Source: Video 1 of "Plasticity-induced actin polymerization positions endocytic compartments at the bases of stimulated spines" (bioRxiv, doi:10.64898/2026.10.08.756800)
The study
The authors use live imaging and single-particle tracking in cultured rat hippocampal neurons to examine where endosomes and lysosomes are located in dendrites and how they move, before and after stimuli that induce synaptic plasticity at dendritic spines.

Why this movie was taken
It introduces the imaging of the endosome marker. It shows a dendrite of one neuron (14-21 days in vitro) expressing Rab4-mEmerald, a marker of early/sorting endosomes, shown in white on black. The caption mentions no stimulation or drug. The white outline is not explained in the caption; it probably marks the edge of the dendrite and its spines. Single panel, spinning disk confocal, 100x objective. Per the methods, displayed images are background-subtracted, bleach-corrected and thresholded, so dim signal may be missing. 400 frames, about 0.05 s apart (20 frames per second), with the printed clock running from 0.00 to 19.95 s. Scale bar 5 µm.

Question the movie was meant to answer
What does the Rab4 signal look like in a living dendrite, and what, if anything, does it do over about 20 s?

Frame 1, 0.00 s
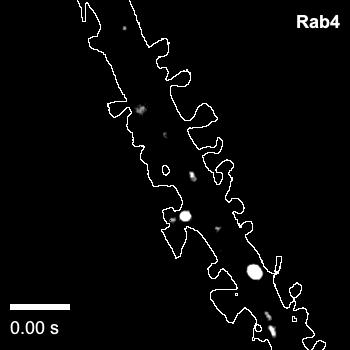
This is a stretch of dendrite from a cultured hippocampal neuron, its shaft lined on both sides by protrusions that are mostly dendritic spines, the sites that receive most excitatory synapses. Rab4 is a small GTPase that, in its GTP-bound form, sits on early and sorting endosomes. In other work it drives rapid return of internalised cargo to the plasma membrane, and in dendrites such cargo includes glutamate receptors, so where these endosomes sit could affect which synapses they supply. Endosomes are known to travel long distances on microtubules by kinesin and dynein, enter spines along actin, or stay put, tethered or hemmed in by crowded cytoplasm. Twenty frames per second should separate fast runs from confined jitter, here without a stated stimulus.

At the start, the Rab4 endosomes are few, scattered and very unequal. Two carry far more signal than the rest: one in the shaft, roughly 1.3 µm across, and a smaller one at the base of a protrusion, with a dim neighbour reaching into it. These may be enlarged sorting endosomes, perhaps swollen by Rab4 overexpression, or unresolved clusters; saturation exaggerates their size. The others are small and faint, some elongated, possibly tubulating or paired. Most spines show no Rab4 above threshold. One frame cannot show which endosomes are mobile.

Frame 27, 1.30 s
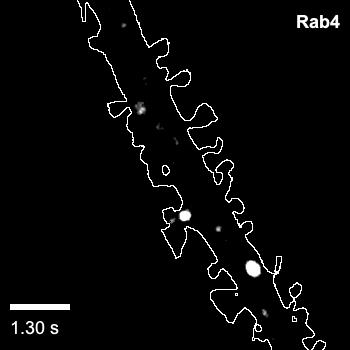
Two of the Rab4 endosomes are in directed, motor-driven transit at once, and a third is just setting off. An endosome in the mid-shaft travels about 3 µm along the dendrite in 1.3 s (roughly 2.5 µm/s), and a bright one near the field edge, behind the largest endosome, runs the opposite way at about 3 µm/s, leaving the field by about 0.6 s. Such steady, fast, persistent movement fits kinesin or dynein on microtubules rather than diffusion. Dendritic microtubules have mixed polarity in other work (PMC10035078), so neither motor nor destination can be assigned. Both runners were elongated at the start, perhaps stretched by motors; the mid-shaft one dims as it goes, probably leaving focus. From about 0.95 s a faint endosome ahead of it, still until then, also starts toward the distant cluster and gains about 0.7 µm.

The bright endosome at the protrusion base stays put while its dim neighbour flickers, suggesting tethering or confinement. The largest endosome shifts only about 0.3 µm along the shaft, mostly late, and lengthens slightly. It may be starting to be pulled, but its size could also slow it.

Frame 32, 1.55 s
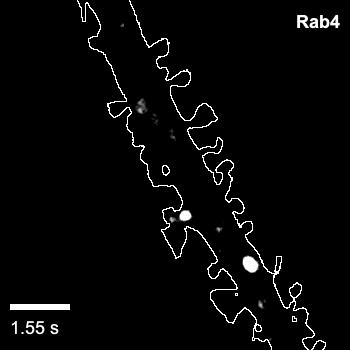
The largest Rab4 endosome is now in sustained transport. It moves about 0.45 µm along the shaft in 0.25 s (nearly 2 µm/s), advancing almost every frame without reversing. This supports the earlier guess that it was starting to be pulled, so its size does not prevent fast travel, though drag or opposing motors may hold its speed down.

A smaller endosome behind it runs the same way faster, about 0.8 µm at roughly 3 µm/s. Further along the shaft, the dimming mid-shaft runner and the endosome that set off ahead of it also keep going that way at 2 to 3 µm/s, so four endosomes now share a heading. The endosome at the protrusion base and the small one between it and the largest endosome stay put, arguing against drift of the whole dendrite or bulk flow. The shared heading probably reflects similar motors on like-oriented microtubules, while the stationary endosomes are likely tethered, confined or lacking engaged motors.

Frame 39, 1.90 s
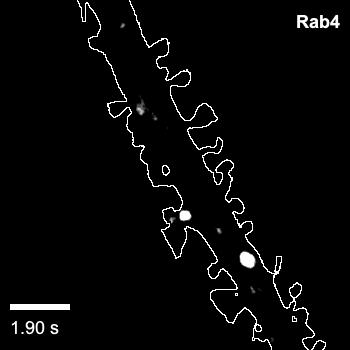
The largest Rab4 endosome keeps running along the shaft but has slowed. It covers about 0.45 µm in 0.35 s (roughly 1.3 µm/s, down from nearly 2), in small steps without a clear pause or reversal. That fits continued microtubule transport under a higher effective load, perhaps from drag in the crowded shaft, fewer engaged motors or opposing ones; a focal plane view cannot separate these.

The small endosome behind it travels about 1.3 µm the same way, averaging nearly 4 µm/s, and narrows the gap from about 3.4 to 2.5 µm. It ends drawn out along the dendrite and dimmer, possibly stretched by motors or leaving focus. The two are still clearly separate, so nothing shows contact or fusion.

The endosome at the protrusion base and the small one ahead of the largest remain confined. Of the two faint runners further along, the leading one halts about 1.3 µm from the centre of the distant cluster, having moved about 1.4 µm in all, while the former mid-shaft runner keeps creeping forward as it fades toward threshold. The halt beside the cluster could mean motor release or local capture.

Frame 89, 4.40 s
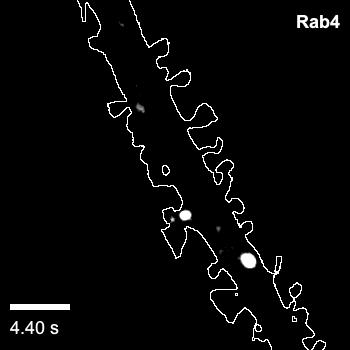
The largest Rab4 endosome has stopped travelling. Having covered about 0.45 µm in the previous 0.35 s, it now shifts only about 0.1 µm over 2.5 s, slightly back the way it came. The stop probably means that its motors detached, balanced against opposing ones, or met an obstacle or tether; motion alone cannot tell these apart. The earlier run was therefore a short burst within an otherwise confined state.

The smaller endosome behind it fades as it closes in and is lost by about 2.25 s. At 2.35 s the large endosome briefly bulges on that trailing side, and from about 2.65 s a small nub projects from its leading flank, on the side facing the protrusion base, flickering there until 4.40 s. The small endosome may have reached the large one and slipped along its flank; a tubule or an unrelated neighbour would look similar, and the saturated signal cannot show whether membrane was exchanged. A dim punctum further ahead, flickering in place since about 0.5 s, stays near threshold.

The endosomes at the protrusion base, ahead of the large one and in the distant cluster all hold position while varying in brightness. For now, confinement dominates among the visible endosomes.

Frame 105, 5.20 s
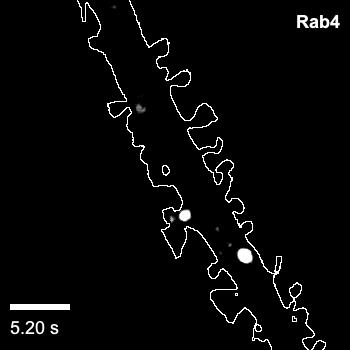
The largest Rab4 endosome has started moving again in its original direction, so its stop was a pause and not the end of transport. It creeps no more than about 0.1 µm until 4.95 s, then advances about 0.4 µm in the next 0.25 s (roughly 1.5 µm/s), close to its speed before stopping. This argues against a durable tether and revises the last note's "short burst within a confined state" toward stop-and-go transport. Motors probably re-engaged, won against opposing ones, or cleared an obstacle.

Near the far end, a faint endosome that had sat still since the start sets off at about 4.5 s and moves about 1.6 µm along the shaft the same way, advancing steadily at over 2 µm/s, so this second runner also fits microtubule transport. A dim punctum flickers at the leading flank of the large endosome from about 5.00 s and stands clear ahead of it by 5.20 s; it may have come from the nub seen there, or be a small endosome entering focus.

The endosomes at the protrusion base, ahead of the large one and in the distant cluster remain confined, so the whole dendrite is not drifting.

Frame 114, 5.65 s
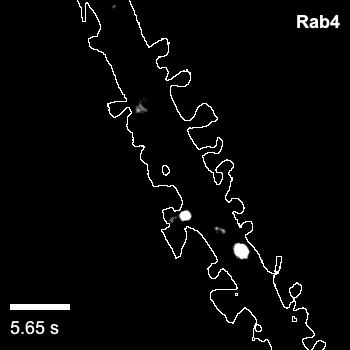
The largest Rab4 endosome keeps travelling along the shaft, covering about 0.5 µm in 0.45 s but slowing from roughly 1.5 to 0.8 µm/s, again without a clear reversal. The loss of speed suggests rising load or fewer engaged motors, as in its previous run.

The faint punctum ahead of it proves to be a small endosome in rapid directed transit. It runs about 1.3 µm the same way at around 3 µm/s, pulling ahead of the large one, then slows abruptly beside the confined endosome there. By the end the two lie about 0.5 µm apart, joined by a dim bridge. This could be a tubule or the start of contact, but at this spacing optical blur could fill the gap, and fusion is not shown. The runner may have been captured there, or met the same obstacle or tether that holds its neighbour.

The far-end runner slows to a stop near the field edge by about 5.4 s and has just begun to come back. The endosome at the protrusion base and the distant cluster stay confined, flickering only in brightness.

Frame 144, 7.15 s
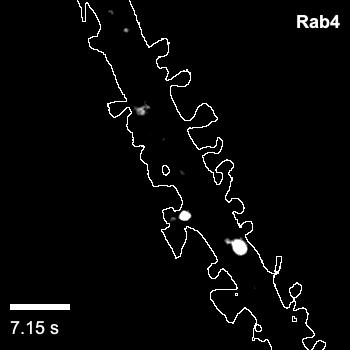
The largest Rab4 endosome stalls again as the small pair ahead of it comes back to meet it. The large one advances only about 0.3 µm, mostly by 6.15 s, then barely moves, fitting stop-and-go transport. The pair holds place at first, then moves back about 1.2 µm, fastest near the end (roughly 1.5 µm/s). The runner's stop was therefore no lasting capture, and its neighbour is not permanently confined.

Both could be carried by an opposing motor, or pulled by a tether to the large endosome. At 7.15 s the small signal abuts the large one through a narrow neck. This is the first clear apparent contact, but it may be overlap or blur, and saturation could hide whether cargo or membrane is exchanged.

Near the far end, the endosome that had run out to the field edge returns about 2.2 µm toward the large one, slowing until it stops at about 6.65 s. So the same endosome can travel both ways, which suggests that it carries opposing motors or changed microtubule. The protrusion-base endosome and the distant cluster remain confined.

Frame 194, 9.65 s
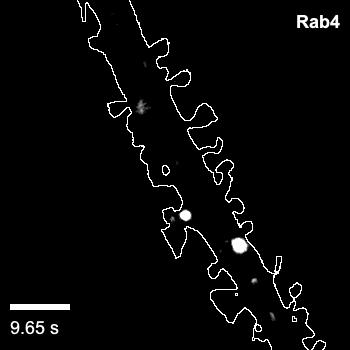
A small Rab4 endosome leaves the back of the stalled large one soon after the other small signal met its front. The attached signal is drawn in by about 7.4 s, a bulge then shifts along the flank facing the protrusion base, and from 7.75 s a thin stalk projects from the trailing side and pinches off at about 7.95 s. The freed endosome moves nearly 2 µm toward the field edge at roughly 1 µm/s. Passage along the flank fits this order and heading best, but saturation hides the middle step, so brief fusion followed by budding remains possible. A faint nub keeps flickering at the leading flank.

The large endosome itself shifts only about 0.1 µm in 2.5 s, so its pause is local. Behind it, another faint punctum runs away at about 2 µm/s until about 8.4 s, then stops.

Between the protrusion base and the distant cluster, a near-threshold punctum advances about 3 µm toward the large endosome, then seems to turn back after 8.4 s. At the far end, the endosome that had paused at 6.65 s sets off again from about 8.5 s and covers nearly 3 µm toward the cluster at about 2.5 µm/s. The protrusion-base endosome and the cluster remain confined.

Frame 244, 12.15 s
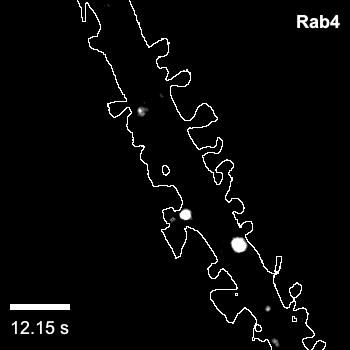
The largest Rab4 endosome stays parked, shifting less than 0.1 µm in 2.5 s, while smaller ones carry traffic on both sides of it. The endosome that left its trailing side travels another 2.6 µm or so at a sustained 1 µm/s, without a long pause or reversal, and is now nearly 6 µm from its centre. Such persistence fits microtubule transport; the slower pace may reflect motor type, opposing motors or drag. The faint punctum that had stopped ahead of it starts again, runs about 2 µm and lingers at the field edge, probably starting back by 12.15 s.

The far-end endosome runs on at about 3 µm/s, halts about 2 µm to the side of the distant cluster by 10.7 s, goes back about 2 µm by 11.7 s and returns to the same place by 12.15 s. Repeated reversals of one endosome suggest that opposing motors take turns; purified dynein and kinesin on one vesicle can do this without added regulators (PMC10662051).

From about 11.45 s the cluster extends a faint strand toward the shaft centre, about 1.3 µm from its middle, and by 12.1 s only a detached spot remains beyond it. This may be a tubule breaking off. The protrusion-base endosome stays confined, and its dim neighbour only flickers.

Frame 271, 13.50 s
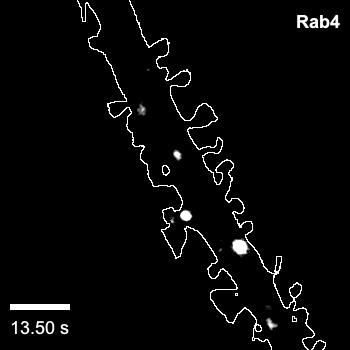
A Rab4 endosome is carried away from the distant cluster along the mid-shaft toward the parked large one, the opposite way to the large one's earlier runs. It stands clear of the cluster by 12.20 s, about 1.5 µm from it and where the cluster's strand had just ended, then covers roughly 3 µm between 12.40 and 13.50 s, at 2 to 3.5 µm/s without reversal, fitting kinesin or dynein on microtubules. So it probably broke off from the cluster; in other work Rab4 sits on tubular networks that emanate from endosomes (PMC2808209). A separate endosome lying beside the cluster would look similar. Its brightening probably means it is entering better focus. The shuttling endosome beside the cluster turns once more and runs about 2.3 µm back toward the far end.

Behind the large endosome, the punctum near the field edge runs about 1.6 µm back toward it by 12.60 s, then halts near the slow outbound one, which stalls. Their signals become one irregular body by 12.80 s, but a faint spot near the slow one's site reappears by 13.30 s, so fusion is not shown.

The large endosome stays parked until the last 0.2 s, when it slips nearly 0.2 µm backward, possibly the start of a reversal. The protrusion-base endosome remains confined.

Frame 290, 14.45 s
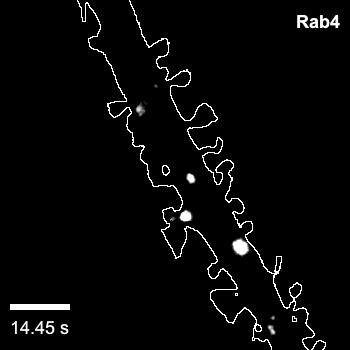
The Rab4 endosome in the mid-shaft finishes its run and halts in open shaft. It keeps a steady pace of about 3 µm/s until 14.15 s, slows to roughly 2 µm/s, and gains almost nothing after 14.30 s, about 2.4 µm in all. No other visible endosome lies within about 3 µm, so contact with a labelled neighbour is an unlikely cause. Motor detachment, an opposing motor or an unlabelled obstacle would fit, and earlier stops ended in fresh runs, so this may be only a pause.

Beyond the distant cluster, the shuttling endosome turns again and runs about 1.3 µm the same way from 13.80 to 14.30 s, stopping at nearly the same time. That may be coincidence.

The largest endosome barely moves, so its backward slip did not become a reversal. Near the field edge, the irregular body keeps changing shape and ends as separate spots, further against stable fusion. The cluster and protrusion-base endosome remain confined.

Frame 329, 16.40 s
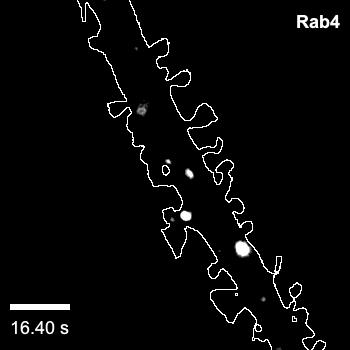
Two Rab4 endosomes near the field edge leave their meeting place in opposite directions, so their overlap was an encounter without lasting fusion. The outer one runs about 1.2 µm away from the large endosome by 14.80 s (over 3 µm/s), slows and reaches the edge. The other moves about 1.7 µm toward the large endosome at a steady 0.9 µm/s. Opposing motors, or the same motor on oppositely oriented microtubules, would explain the split.

The largest endosome shifts slightly forward, then from 15.40 s creeps about 0.4 µm backward, so the earlier slip has resumed as a slow reversal, perhaps a tug-of-war. The mid-shaft endosome drifts back about 0.5 µm and stalls. A faint punctum appearing on its far side at about 15.9 s brightens and probably covers 1.5 to 2 µm toward the large one by 16.40 s.

Beyond the distant cluster, the shuttling endosome reverses at once and runs about 3 µm toward the far end in 1 s, then parks from about 15.4 s. The cluster stays in place but now looks ring-like, possibly the membrane of one enlarged endosome or small endosomes grouped together; it is too dim to decide. The protrusion-base endosome remains confined.

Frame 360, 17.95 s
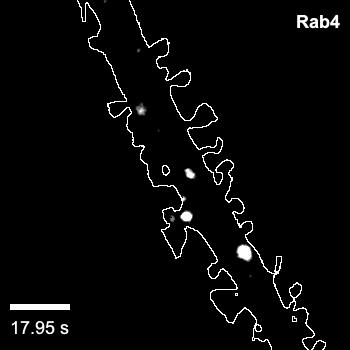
A small Rab4 endosome makes a fast directed run past the stalled mid-shaft endosome, then slows near the protrusion-base endosome. This confirms the faint runner suspected at 16.40 s. It moves at about 4 µm/s at first, passes its neighbour about 1 µm to the side without stopping, and falls below 1 µm/s by the end, covering roughly 3.3 µm. Microtubule motors fit the run. The slowing could reflect motor release, a tether or crowding at the shaft edge. It finishes dimmer, about 1.4 µm from the protrusion-base endosome, so neither contact nor spine entry is shown.

The largest endosome holds until 17.70 s, then jumps about 0.3 µm backward (over 1 µm/s), so its reversal proceeds in bursts. The endosome from the field-edge encounter continues toward it for about 2.2 µm, averaging 1.4 µm/s and fading.

The distant cluster's ring does not persist, which weakens the single-enlarged-endosome reading; cluster and protrusion-base endosome remain confined.

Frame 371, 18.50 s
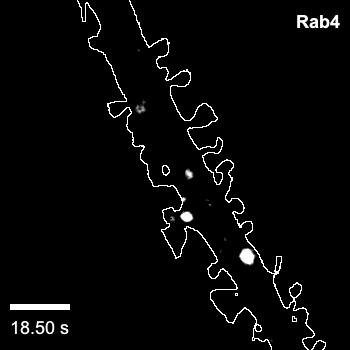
The stalled mid-shaft Rab4 endosome may be releasing a small carrier. It is elongated toward the large endosome at the start; a faint strand lies beyond that end at 18.05 s, a punctum joined by a thin link follows at 18.15 s, and this then moves off while the main body stays. The dim signal reaches about 3 µm from it by 18.50 s, covering about 2 µm unevenly at 4 to 5 µm/s and at times splitting into two spots. In other work, recycling endosomes pull out tubules that are cut into carriers, and this sequence would fit, but a separate endosome passing close by could look the same because the signal is near threshold.

The largest endosome keeps reversing, about 0.4 µm at roughly 0.7 µm/s, more steadily than before. The punctum approaching it from behind fades, with no contact seen. The earlier fast runner now sits still at the shaft edge, supporting capture or motor release. The protrusion-base endosome remains confined, and the distant cluster looks ring-like only intermittently.

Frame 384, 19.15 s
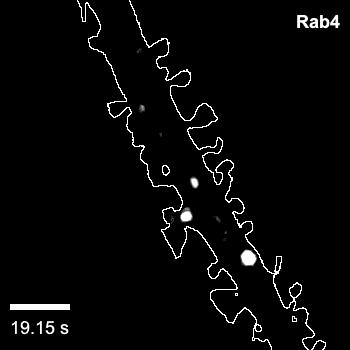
The mid-shaft Rab4 endosome resumes transport, so its stall was a pause. It holds until about 18.80 s, then runs about 0.7 µm toward the large one at roughly 2 µm/s, its earlier direction, fitting microtubule motors that re-engaged or overcame opposing ones. It stays compact and brightens, probably from better focus, which leaves carrier release unsettled. The faint signal that may have come from it continues about 1.5 µm the same way, then lingers after about 18.95 s.

The runner at the shaft edge also leaves its stop at about 18.80 s, so lasting capture there is unlikely. It travels about 0.7 µm in 0.35 s and ends abutting the protrusion-base endosome. This is the first apparent contact between them; it could be docking or overlap, and saturation hides any membrane exchange. Their shared timing may be coincidence, since the protrusion-base endosome and distant cluster hold position.

The largest endosome's reversal slows to about 0.2 µm overall.

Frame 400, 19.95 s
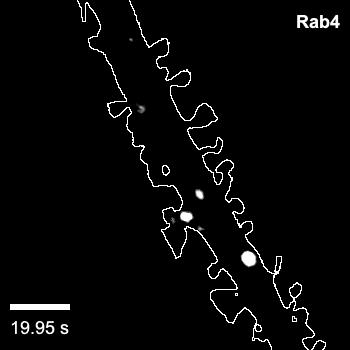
The small Rab4 endosome that abutted the protrusion-base one probably did not dock there for good. Its signal merges with the larger body by 19.30 s, which bulges on its far shaft side at 19.40 s. Faint spots lie beyond that side by 19.55 s, and a clearer punctum sits about 1.5 µm from its centre at 19.95 s. Passage along the shaft edge fits best, though a carrier budding after fusion would look similar.

The mid-shaft endosome travels about 1 µm further, slowing from nearly 2 µm/s almost to a halt, another stop-and-go run. The faint signal ahead of it probably drifts back about 1 µm before fading, so its release as a carrier remains unproven. The largest endosome's reversal has stalled.

Over 20 s without stated stimulation, Rab4 endosomes switch between bursts of probably motor-driven transport in both directions and pauses, while the protrusion-base endosome and distant cluster stay confined. No endosome is clearly seen entering a spine.

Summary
Rab4 marks early and sorting endosomes, which in other work quickly return internalised cargo, including glutamate receptors in dendrites, to the surface. In this dendrite, a few unequal endosomes alternate between runs and pauses. The runs, about 1 to 4 µm/s and persistent, fit kinesin or dynein on microtubules; the pauses suggest motor release, opposing motors, tethers or crowding.

The largest endosome moves about 2.6 µm along the shaft in bursts (about 1 to 2 s and 5 to 6 s), broken by a stop near 2 to 4.9 s. It creeps, then stays parked, for most of 6.15 to 13.3 s, then reverses slowly and intermittently, ending about 1.4 µm back. Smaller endosomes travel both ways. One from the far end rests until 4.5 s, then runs out, back, past the resting place toward the distant cluster, and reverses several more times beside it (4.5 to 15.4 s). Another leaves the back of the large endosome at 7.95 s and runs outbound to about 12.5 s. A third separates from the distant cluster at about 12.1 s, runs until 14.4 s and restarts at 18.8 s. Several meet briefly without proven fusion. The protrusion-base endosome and the main body of the cluster stay confined, so the dendrite itself is not drifting.

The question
The movie answers it clearly for this one dendrite, within its limits. Rab4 appears as discrete endosomes, from faint puncta to a body about 1.3 µm across, mostly in the shaft. Frames at 0.00, 4.40, 9.65, 16.40 and 19.95 s show the large endosome advancing and then backing up while the protrusion-base one stays put. Runs are clearest at 0 to 1.9, 4.5 to 6.65, 12.4 to 14.4 and 16.4 to 17.95 s. A dim signal persists inside one protrusion, but no endosome is clearly seen entering a spine. Thresholding may hide dim endosomes, defocus mimics loss, and motors are inferred, not shown.

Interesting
1. The largest endosome ends at 19.95 s within about 0.15 µm of its 4.40 s pause site, after leaving and reversing. This may mark a local obstacle, a tether or a microtubule junction, or be chance. The return is clear, the cause is a guess. Longer tracking with labelled microtubules, actin and endoplasmic reticulum would show whether stops recur there.

2. Both long-confined structures lie beside protrusions: the bright endosome at one base and the cluster about 1 µm from another. Local anchoring might keep recycling near chosen synapses. Confidence is low, as there are only two and spines are dense. Compare many stationary endosomes with randomised positions, then disrupt actin or myosin V/VI.

3. Larger endosomes may shed small carriers: the cluster extends a strand whose tip separates and becomes a runner (11.45 to 12.4 s), a stalk pinches off the large endosome just after another signal merged with it (7.75 to 7.95 s), and the mid-shaft endosome seems to release a strand (18.05 to 18.50 s). Confidence is moderate for the cluster and low for the others, since endosomes passing alongside would look similar. Image unthresholded volumes with labelled receptor cargo, and perturb a scission factor.

